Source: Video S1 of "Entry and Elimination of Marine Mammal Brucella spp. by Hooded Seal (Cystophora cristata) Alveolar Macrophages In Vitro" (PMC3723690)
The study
The authors wash cells out of the lungs of euthanized hooded seals (bronchoalveolar lavage, BAL), culture the adherent ones, characterise them, and then challenge them with several Brucella strains to see what happens to the bacteria.

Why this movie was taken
It is part of the basic description of the cultured cells, before any infection; no bacteria are present. Unlabelled BAL cells, 7 days in culture, are seen in phase contrast (grey). Green is the fluorescence of 2 µm carboxylate-modified latex beads, supplied in fresh medium (0.05% v/v) after initial calibration of the microscope. Single panel, Nikon BioStation, 20x objective, an area of about 10 cells, 85 frames over 6 h. The interval is not constant: every 3 min for the first 3 h, every 5 min for the next hour, every 10 min for the last 2 h. The elapsed time is printed at lower left and a 10 µm scale bar at lower right.

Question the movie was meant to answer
How do the living adherent BAL cells look and behave in culture over six hours in the presence of beads?

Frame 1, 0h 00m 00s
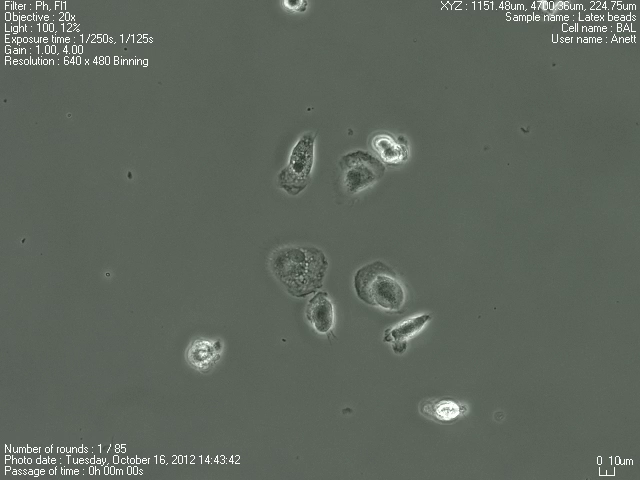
These are adherent cells washed from a hooded seal's lung, probably mostly alveolar macrophages, since those dominate lavage in other mammals and stick readily to plastic. Such cells crawl by pushing out actin-driven lamellipodia, gripping the substrate and retracting the rear. They clear particles by wrapping membrane around them and sending the phagosome on to lysosomes. Carboxylated latex is negatively charged, and in other species macrophage scavenger receptors such as MARCO bind it without antibody. A 2 µm bead is in the size range for phagocytosis, so the movie can test whether these cells explore, capture and keep particles, although shape alone cannot prove cell type.

At the start the population is sparse and mixed. Several cells are well spread, up to about 40 µm across, with a thin skirt around a thicker body and a granular, vesicle-rich cytoplasm. In some the skirt is lopsided, and others are elongated, suggesting polarity for migration. One small cell has fine threads at one end, probably retraction fibres. A few are rounded and phase-bright, so weakly attached, retracted, dividing or dying; one frame cannot say which. No bead fluorescence is evident on or in any cell, so uptake, if it comes, starts from a clean baseline.

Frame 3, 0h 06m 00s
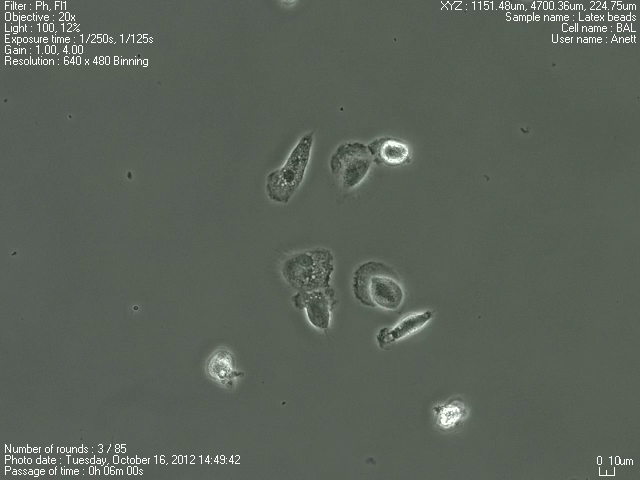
The cells are actively remodelling their actin within minutes. The small cell beneath the largest one turns a narrow tip into a broad, ruffled lamella where the two meet, with lobes spreading to both sides. Its threads stay at the opposite end, supporting the idea that they are retraction fibres. The larger neighbour draws in its far margin, leaving fine fibres, and pulls back slightly at the contact. It may be responding to touch or simply migrating; nothing suggests fusion or engulfment.

The elongated upper cell advances its broad front by roughly 10 µm while its tail tip stays put, so it lengthens: protrusion is outrunning rear release, which needs adhesion turnover and myosin contraction. The phase-bright cells are mobile too. One shifts about 15 µm with a process leading, and another swings its protrusions round to meet its neighbour. That makes death an unlikely explanation for their rounding; weak attachment fits better. No cell yet carries bead fluorescence, so this motility precedes any visible capture.

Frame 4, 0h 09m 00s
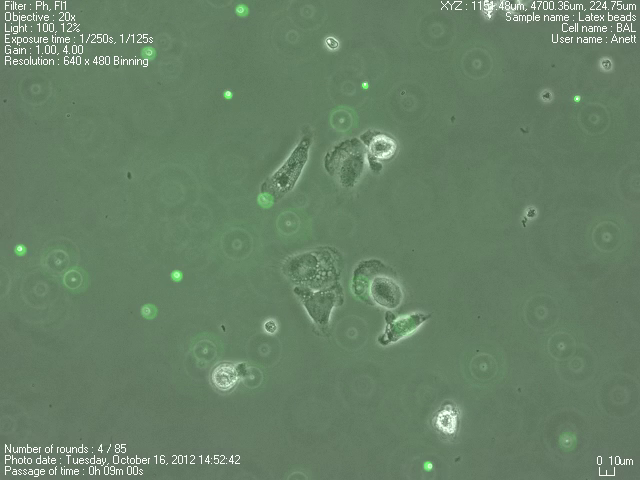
The bead-containing medium has now arrived, so the cells meet their particles between 6 and 9 minutes. Most beads are broad, defocused rings, still suspended above the cells; only a few sharp points lie near the substrate. By Stokes' law, polystyrene beads of 2 µm should sink somewhat under 10 µm per minute, so settling through millimetres of medium would take hours, and settling and cell movement probably limit early encounters. Blurred bead signal overlies the front of the elongated upper cell, the skirt of the skirted cell and the spindle-shaped cell, but this is overlap in projection and shows neither binding nor uptake.

The adherent cells kept their places through the medium change, including the phase-bright ones, which weakens the earlier suggestion that those are weakly attached. Remodelling continues: the small lower cell widens into a triangle and grows a thin fringe where its fibres were, the spindle cell splits its blunt end into two lobes, and the upper phase-bright cell extends a second lamella. The largest cell shows more prominent vesicles, possibly macropinosomes, though a focus shift could reveal existing ones. New small phase-bright bodies are probably resuspended cells or debris.

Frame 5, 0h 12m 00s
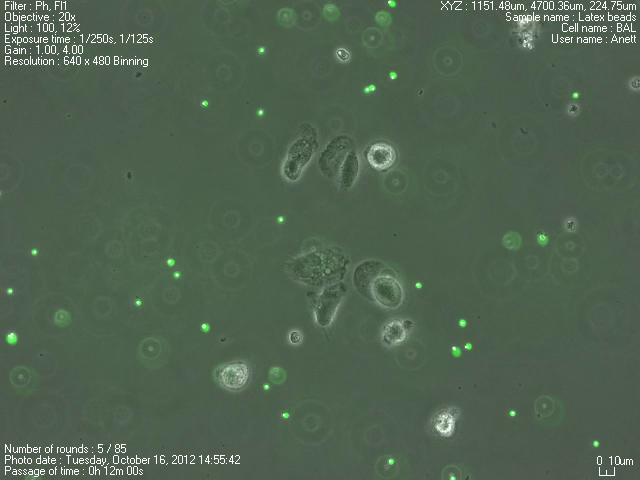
Several cells have switched from protruding to contracting, faster than they spread. The spindle cell rounds into a phase-bright body with one small lobe, the elongated upper cell pulls its broad front back by about 20 µm, and the upper phase-bright cell loses its side lamellae. The triangular cell narrows, trailing a fibre. This probably reflects RhoA-driven myosin contraction with loss of adhesions. The elongated cell does not only shrink: its pointed tail broadens into a small ruffle as the front withdraws, so protrusive activity may be moving to the opposite end. The closeness to the medium change suggests a response to fresh medium or flow, though ordinary cycling is possible. The spindle cell shows that phase-bright rounding can be a rapid contractile state, so it need not signal death.

More beads are now sharp, so they are settling, but mostly onto bare substrate. The bead signal over the elongated cell's front and the spindle cell has gone, supporting overlap rather than capture. Several small bright bodies drift the same way, consistent with unattached material in residual flow. The largest cell's vesicles persist, so they are probably real. No uptake is evident.

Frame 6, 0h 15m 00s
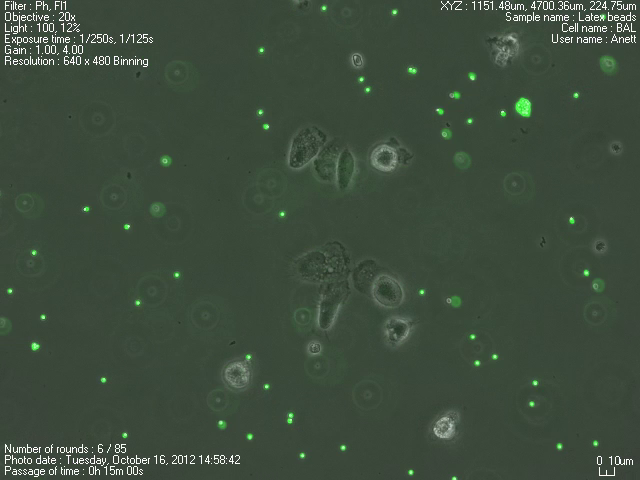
The cells are spreading again only minutes after contracting, which suggests that much of the earlier rounding was a brief, reversible phase. The spindle cell, rounded at 12 minutes, flattens and puts out pointed processes, while the upper phase-bright cell pushes two thin, ruffled lobes from the side away from its neighbours. The elongated upper cell is reversing polarity: its former front withdraws further into a smooth, rounded end that now holds the dark nucleus, while its former tail has become a broad, ruffled margin, and the shortened cell comes up against its neighbour. The largest cell raises a broad ruffle on one side and leaves fibres on the other. Local switching between Rac-driven protrusion and Rho-driven contraction probably underlies this.

Bead supply near the substrate is rising. One sharp bead touches the margin of the rounded lower-left cell, the first convincing candidate for contact, though not yet proof of binding or uptake. The roughly 10 µm fluorescent mass on bare substrate is most likely a newly arrived bead aggregate; a cell filling up within three minutes is implausible.

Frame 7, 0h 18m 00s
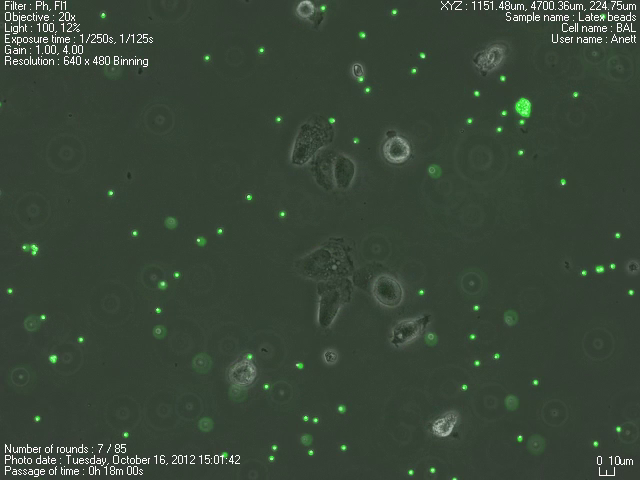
The cells are turning protrusion into movement, and that is now bringing them to the beads. The upper phase-bright cell has shifted its body about 10 µm toward the side where it had pushed out its lobes. Those lobes are mostly gone, leaving a small knob on another side, which fits a protrude-then-contract cycle in a loosely spread cell. The cell at the upper edge advances a similar distance behind a ragged leading lobe, and the spindle cell lengthens into a ruffled front.

The elongated upper cell completes its polarity reversal: it spreads a thin, ruffled lamella from what was its tail, and its old front is now the narrow end. A sharp bead sits at the edge of this new front. The bead at the lower-left cell persists, but it barely moves while the cell shifts several micrometres, so the cell may be exploring a bead stuck to the substrate. Both are plausible contacts; neither shows uptake.

The fluorescent mass stays still and shows bead-sized grains, strengthening the aggregate reading. More beads are in focus, so encounters should become likelier.

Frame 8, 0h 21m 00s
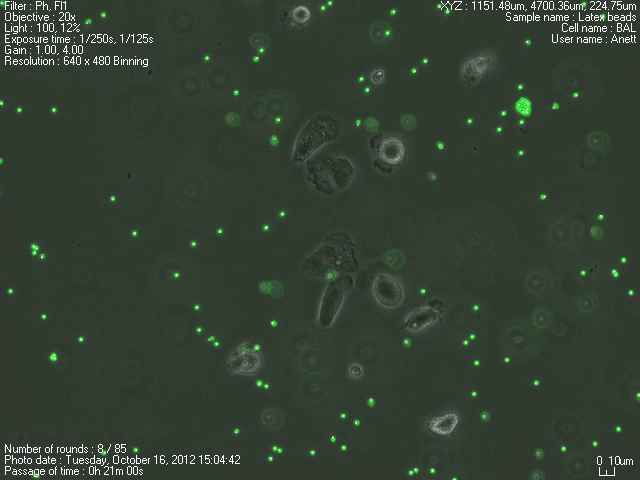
The cells are mostly carrying earlier protrusions through into displacement. The spindle cell moves its body about 10 µm behind its ruffled front, leaving a thin tail, the signature of front protrusion with lagging rear release. The small lower cell does the reverse: it draws in its broad lamella and becomes slender, keeping only a narrow meeting point with the largest cell, which pushes its far margin outward. The upper phase-bright cell spreads dark, ragged lamellae on two sides, a further turn of its protrude-and-contract cycle.

The lower-left cell flattens and moves several micrometres, and the bead at its margin appears to move with it while a bead nearby stays put. If it is the same bead, it is probably bound to the cell rather than stuck to the substrate, as I suggested before. The bead at the elongated cell's edge has gone, leaving no fluorescence in the cell, so that contact was not uptake. A slightly defocused bead overlies the junction of the largest and small cells, perhaps on their surface or still settling.

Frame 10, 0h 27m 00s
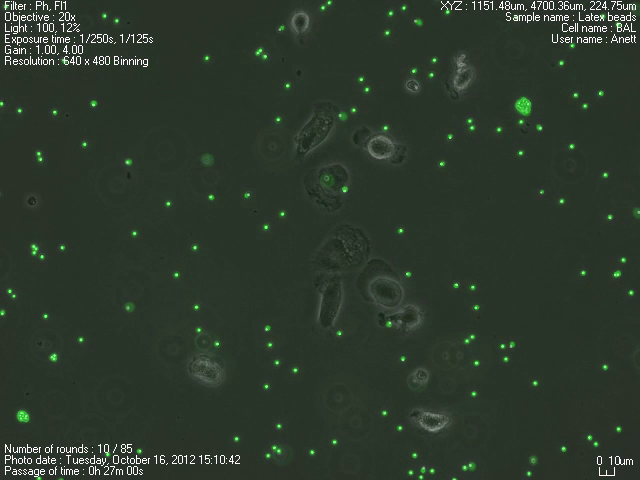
The cells remain vigorously motile, but bead contact is not turning into retention. The lower-left cell migrates about 25 µm in six minutes, roughly 4 µm/min and fast for a macrophage, and leaves the beads at its margin behind. That corrects my suggestion that one was bound to it. The two sharp beads that settled by 24 minutes beside the largest and small cells' contact are also gone, with no fluorescence inside either cell. Latex does not degrade, so they were probably displaced, not ingested.

The spindle cell reverses polarity: its ruffled front withdraws and its former tail becomes a dark lobe, beside which a bead now sits. Rac activity has probably moved to the opposite end. The upper pair separate, and the lower partner extends a lamella away from its neighbour, perhaps contact inhibition of locomotion. A bead at its margin is a plausible contact; the blurred one over its body is probably still above it.

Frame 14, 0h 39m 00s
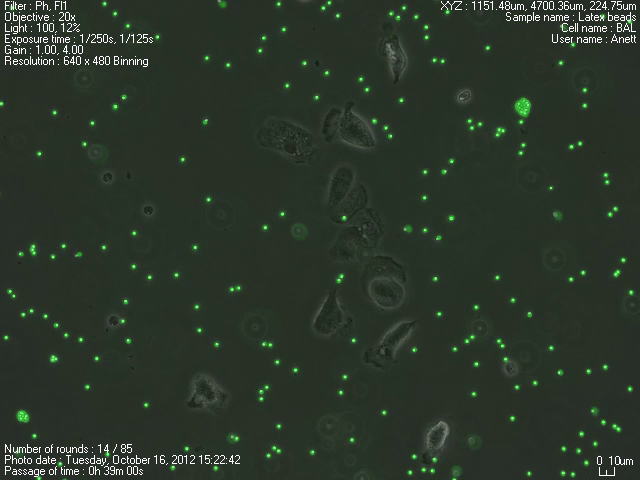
The cells are exploring faster than they are capturing. The ragged cell near the upper edge has crawled about 45 µm in 12 minutes, finishing elongated with a pointed trailing process. The upper phase-bright cell flattens and loses much of its halo, so its rounding was a contractile state and not poor health. The spindle cell completes its polarity reversal: it travels behind a broad, ruffled new front and tapers at the other end.

The elongated upper cell moves off about 20 µm, but its former partner pushes a lamella against the largest cell and stays there. This weakens contact inhibition as a general rule here. The small lower cell detaches from the largest.

Beads keep accumulating on the substrate, yet those seen over cells mostly vanish within one or two frames, leaving no fluorescence inside. Only one sharp bead now overlies cells, at the new contact. Probably beads adhere poorly to these moving membranes and are displaced; engagement by scavenger receptors may be slow or weak.

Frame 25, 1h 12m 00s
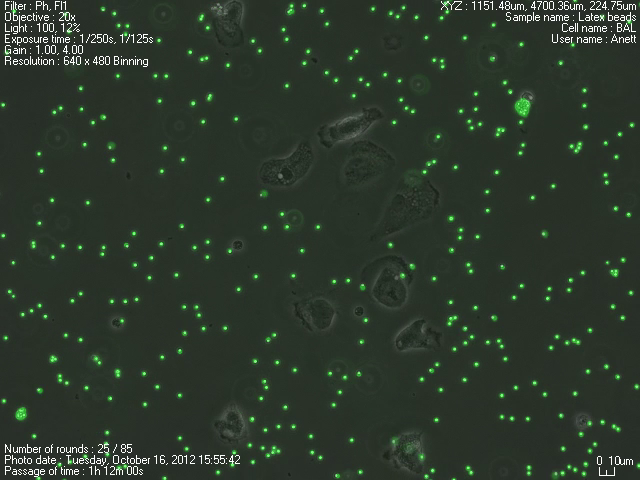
One cell has probably begun to keep beads. The phase-bright cell at the lower edge moves over beads lying beside it by 45 min, and blurred fluorescence appears within its outline. That signal stays with it through rounding, long bipolar stretching at 1 h and re-rounding; by 1 h 12 min the cell is spread, with several fluorescent spots. Co-movement for 27 minutes makes overlap or brief contact unlikely, so my suggestion that beads adhere poorly does not hold for every cell. Surface binding and actin-driven engulfment both remain possible without a focal series.

The other cells still mostly explore. The vesicle-rich largest cell leaves its contact and migrates about 35 µm behind a fan-shaped lamella, tapering to a tail, whereas the spindle cell repeatedly swaps its ruffled end and makes modest net progress. The skirted cell stays in place; two sharp beads now overlie its skirt, too recent to call capture. Fluorescence at the edge of the upper phase-bright cell at 51 min is gone three minutes later. Rising bead density alone therefore does not ensure retention; cells probably differ in receptor engagement or phagocytic readiness.

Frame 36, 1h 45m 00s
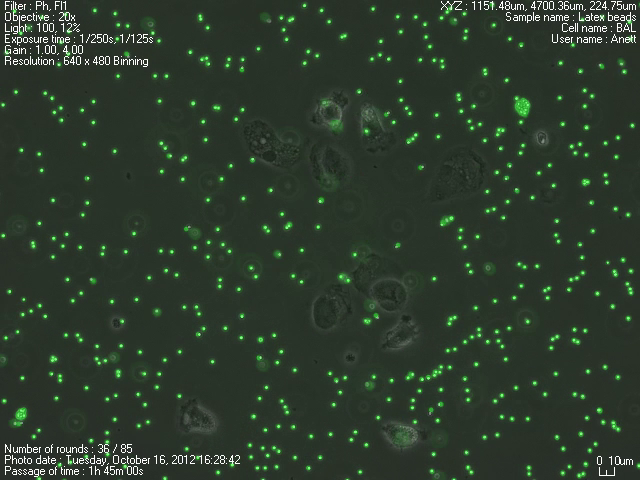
Bead retention is spreading from one cell to a few. The upper phase-bright cell gains a bead cluster at one end by 1h 18m and keeps it for 27 minutes while it rounds, stretches and rounds again; a second signal stays on its opposite side from 1h 30m. The lower cell's internal-looking fluorescence has likewise survived repeated reshaping. Both cells hold beads against strong contraction, so receptor-mediated attachment or engulfment is likely, though projection cannot place beads inside.

A cell trailing a cluster of phase-bright vesicles enters from the upper edge, possibly the ragged cell returning, and travels about 110 µm, at least 3 µm/min, gathering bead signal as it crosses new substrate. Its motility probably raises encounter rate, but movement alone is not enough: the largest cell advances its broad lamella and draws in its tail without keeping the beads it meets. The two beads over the skirted cell do not last, so that contact was not capture. The elongated upper cell, next to the phase-bright one, is now conspicuously vacuolated, with more large vacuoles but no lasting bead signal, probably reflecting fluid uptake or vesicle fusion.

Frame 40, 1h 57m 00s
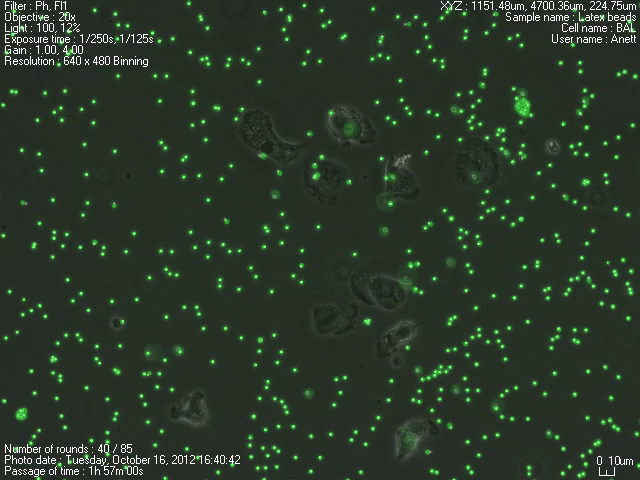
Captured beads are now being carried by their cells. The cell trailing a cluster of phase-bright vesicles crawls about 35 µm in 12 minutes, near 3 µm/min, and one bead beside its body travels with it in every frame while beads on bare substrate do not follow; this is firm attachment or uptake. Its vesicle cluster stays at the rear, probably a contractile uropod shedding or dragging membrane.

The upper phase-bright cell flattens, and one of its two signals, at the cell's end at 1h 48m, lies over its centre by 1h 57m. Much of this comes from the cell spreading a lamella past the beads: the signal itself moves only several micrometres, less than the leading margin. Rearward actin flow or inward phagosome movement could contribute, and the defocus cannot distinguish them. The lower cell also keeps its diffuse bead signal while stretching and respreading.

Other cells remain poor retainers. Beads over the overlapping lower pair come and go, and the largest cell draws in its tail and rounds out without keeping an earlier signal. Beads at the broad cell below the upper phase-bright one are too recent to judge.

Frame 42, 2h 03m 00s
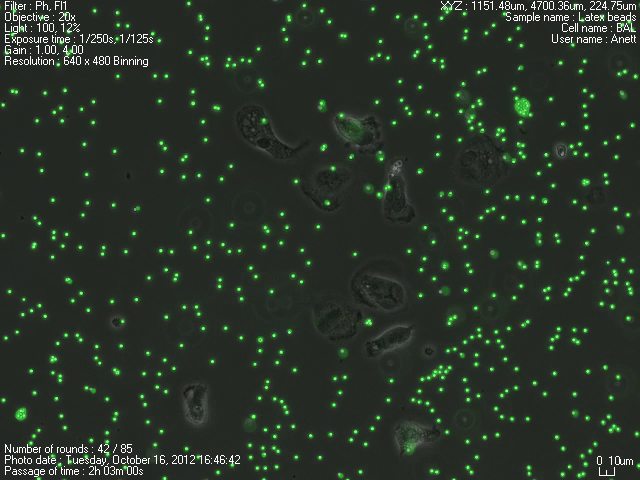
The bead-carrying cells change front while holding their cargo. The cell with the trailing vesicle cluster splits its front into two lamellae, then within three minutes commits to one, becoming slender as that front moves on about 10 µm. Competing Rac-driven fronts, resolved by myosin contraction of the loser, would explain this. Beads stay at its flank near the rear, but another over its body disappears, so only some contacts hold.

The upper phase-bright cell keeps both signals, one sharp at its end and one diffuse over its body, while it stretches and then throws out a broad ruffle; the lower cell also retains its signal through reshaping. Stable attachment or uptake gains support, without proof of location.

The broad cell between them sheds most of the bead row that had gathered along its margin as it reshapes, so those beads were probably not firmly bound. One sharp bead remains at its upper edge and another lies over its new lamella, too recent to judge. The lower-left cell contracts to a compact body, still without beads.

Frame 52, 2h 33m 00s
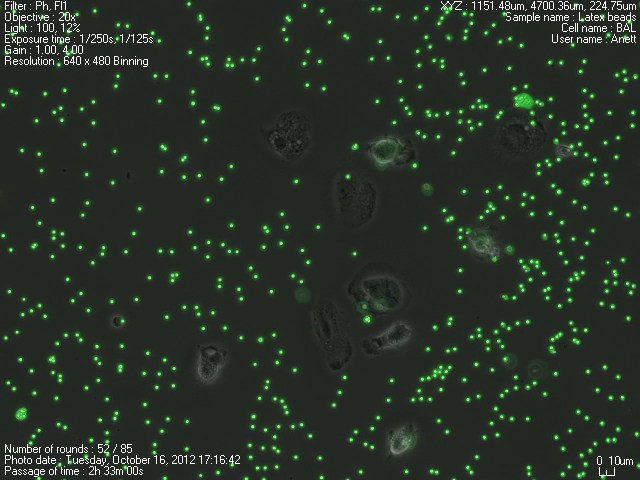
The most mobile bead carrier is now gathering particles as it crawls. After 2h 03m the cell with the vesicle cluster stretches a thin tail. When the tail releases, the body recoils forward about 20 µm in three minutes, as expected when myosin contraction finally breaks rear adhesion. It then turns into bead-rich ground, leaving cleared substrate behind it, while the sharp beads at its flank give way to a diffuse signal over the body. Phagosomes carried inward, or surface beads lifted on a thicker body, would both explain this; persistence through the turn favours firm capture. Some cleared beads may simply have been pushed away. A small granular body vanishes as the cell crosses it at 2h 27m, so it may take up debris too.

The upper phase-bright and lower cells keep their signals through repeated reshaping. The broad cell joins them: the bead left at its upper edge at 2h 03m follows its moves of about 10 µm while beads on bare substrate nearby stay fixed. The largest cell migrates about 30 µm to the bead aggregate, which shifts a few micrometres and changes shape at contact, so it is probably being pushed. Like the vacuolated cell, it shows no lasting load. The skirted cell stays in place; fluorescence newly overlying it is too recent to call uptake.

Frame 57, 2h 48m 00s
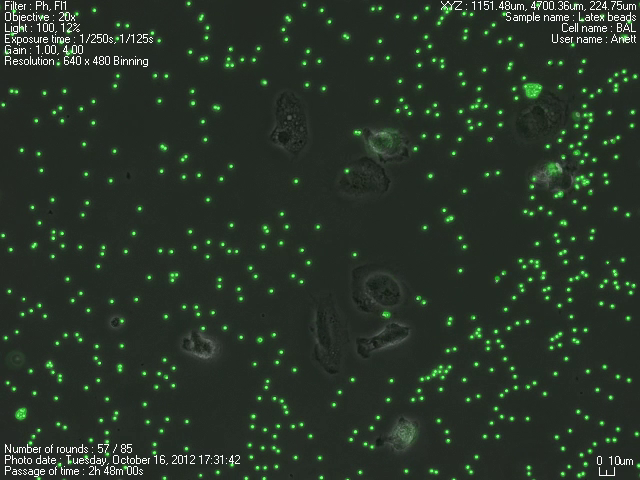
The most active bead carrier is still foraging as it migrates. The cell with the vesicle cluster advances about 65 µm in 15 minutes, over 4 µm/min, reaching the largest cell's margin by 2h 42m and then turning alongside it. That is nearer the roughly 4 µm/min of human monocytes than the 1 µm/min of macrophages moving toward an attractant in culture (PMC4848558). It keeps its diffuse load throughout and leaves cleared ground behind. By 2h 48m its signal resolves into several bead-like spots, probably as the body flattens. Some beads lie at its flank, so the clearing mixes collection with displacement. A small phase-bright body vanishes from its place as this cell crosses it; pickup is possible, but so is masking.

The upper cell's signal swings from body to flank and back within minutes, so its position over the body need not mean phagosome transport; rotation or focus could explain it. The lower cell keeps its load, and the broad cell its single edge bead. The skirted cell loses its fluorescence, so that was not lasting uptake. The largest cell shoves the aggregate about 9 µm by 2h 39m, then moves along it without taking it in, supporting pushing.

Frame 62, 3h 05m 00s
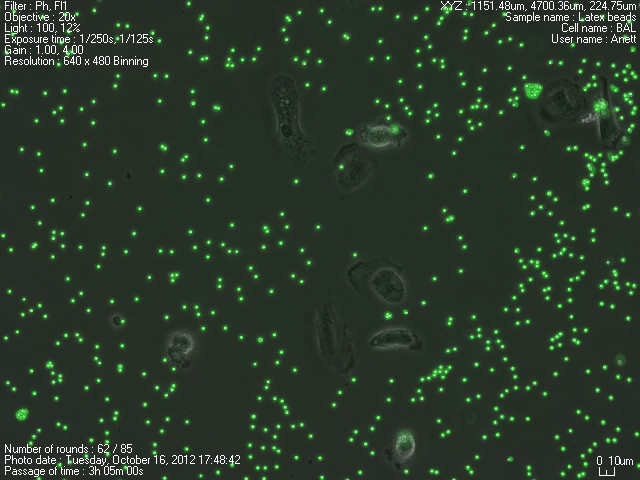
The most mobile carrier repeats a flatten-contract-flatten cycle without losing its beads, the strongest evidence yet for firm capture. By 2h 51m the cell with the vesicle cluster spreads into a thin, dark lamella at right angles to its trailing vesicles, with sharp beads packed between the two. A dark round body about 6 µm wide now sits beside the vesicles and moves little until 2h 54m; it could be the debris crossed earlier. The cell compacts around 2h 57m, blurring the load, then by 3h 05m flattens again about 55 µm from its starting point and the beads come back into focus. Focus and body thickness thus explain much of the earlier switching between diffuse and sharp signal. Rac-driven spreading at the front, with myosin pulling the rear along, would produce this cycle. Beads collected at the boundary could be phagosomes, or surface beads swept back by actin flow.

The upper phase-bright cell, the broad cell with its single bead and the lower cell also keep their signals, the last while rounding up. The largest cell moves about 15 µm off the aggregate and leaves it behind, so it pushed rather than captured it. The vacuolated cell elongates with a new dark lamella, still without a lasting load.

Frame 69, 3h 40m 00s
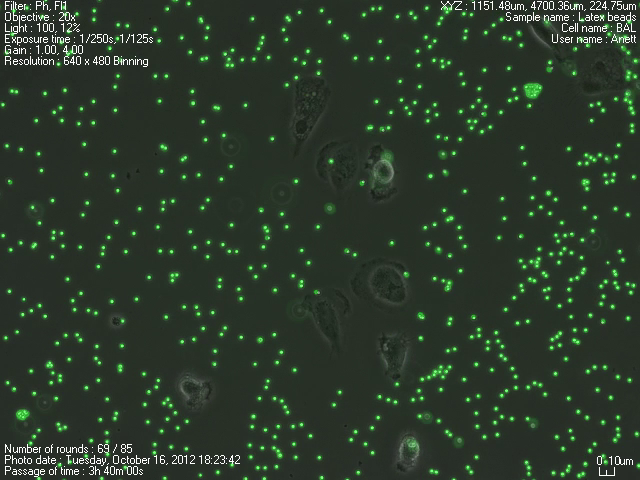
The most mobile carrier takes its beads out of view. Between 3h 05m and 3h 10m its vesicle-rich rear swings forward about 35 µm, roughly twice its usual pace, with the fluorescent load beside it; only the vesicles remain at the field edge by 3h 15m. Rear release under myosin tension probably drives this, and the load's survival supports firm capture.

The other carriers also keep their signals. The upper phase-bright cell contacts its broad neighbour, then separates and ends as a rounded body with dark ruffles at opposite ends; the broad cell holds its one bead through that contact. The lower cell stretches and shortens until bead-like spots resolve over it.

The largest cell migrates another 35 µm or so from the aggregate, which stays put. The vacuolated cell rounds up, then tapers to a tail, still unloaded, so its vacuoles do not signal bead uptake. A small bead cluster shifting back and forth between the skirted and spindle cells moves away by roughly 30 µm after 3h 15m instead of being kept, so some ground is cleared by displacement. New defocused beads drift above and some settle, so cleared ground can refill and bead density alone cannot measure uptake.

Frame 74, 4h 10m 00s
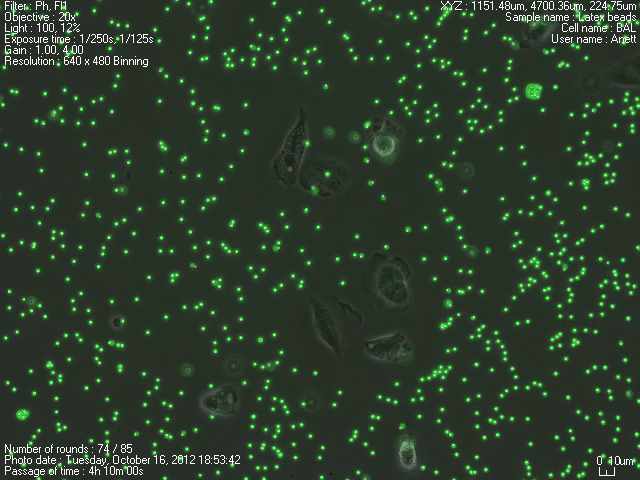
The broad cell beside the upper phase-bright one goes on holding the single bead it has kept since 2h 03m, although it lost the rest of that row. From 3h 40m the bead lies over its body and shifts about 8 µm as the cell makes a similar move, while substrate beads stay fixed, so it is probably bound or engulfed. Poor retention of some beads is therefore not a fixed trait of a cell. The beads newly at its lower margin are too recent to judge. The upper phase-bright cell and the lower cell still keep their loads, the former through flattening, bipolar stretching and re-rounding, which again favours firm capture.

The vacuolated cell reverses polarity: its body moves at least 30 µm toward its former tail, leaving a new taper behind, and ends against the broad cell. Fluorescence over its front at 3h 55m does not last. The small lower cell, now spindle-shaped beside the skirted one, also loses the beads at its lamella within minutes. Competition between Rac-driven fronts probably governs these turns, while capture depends more on secure adhesion than on contact.

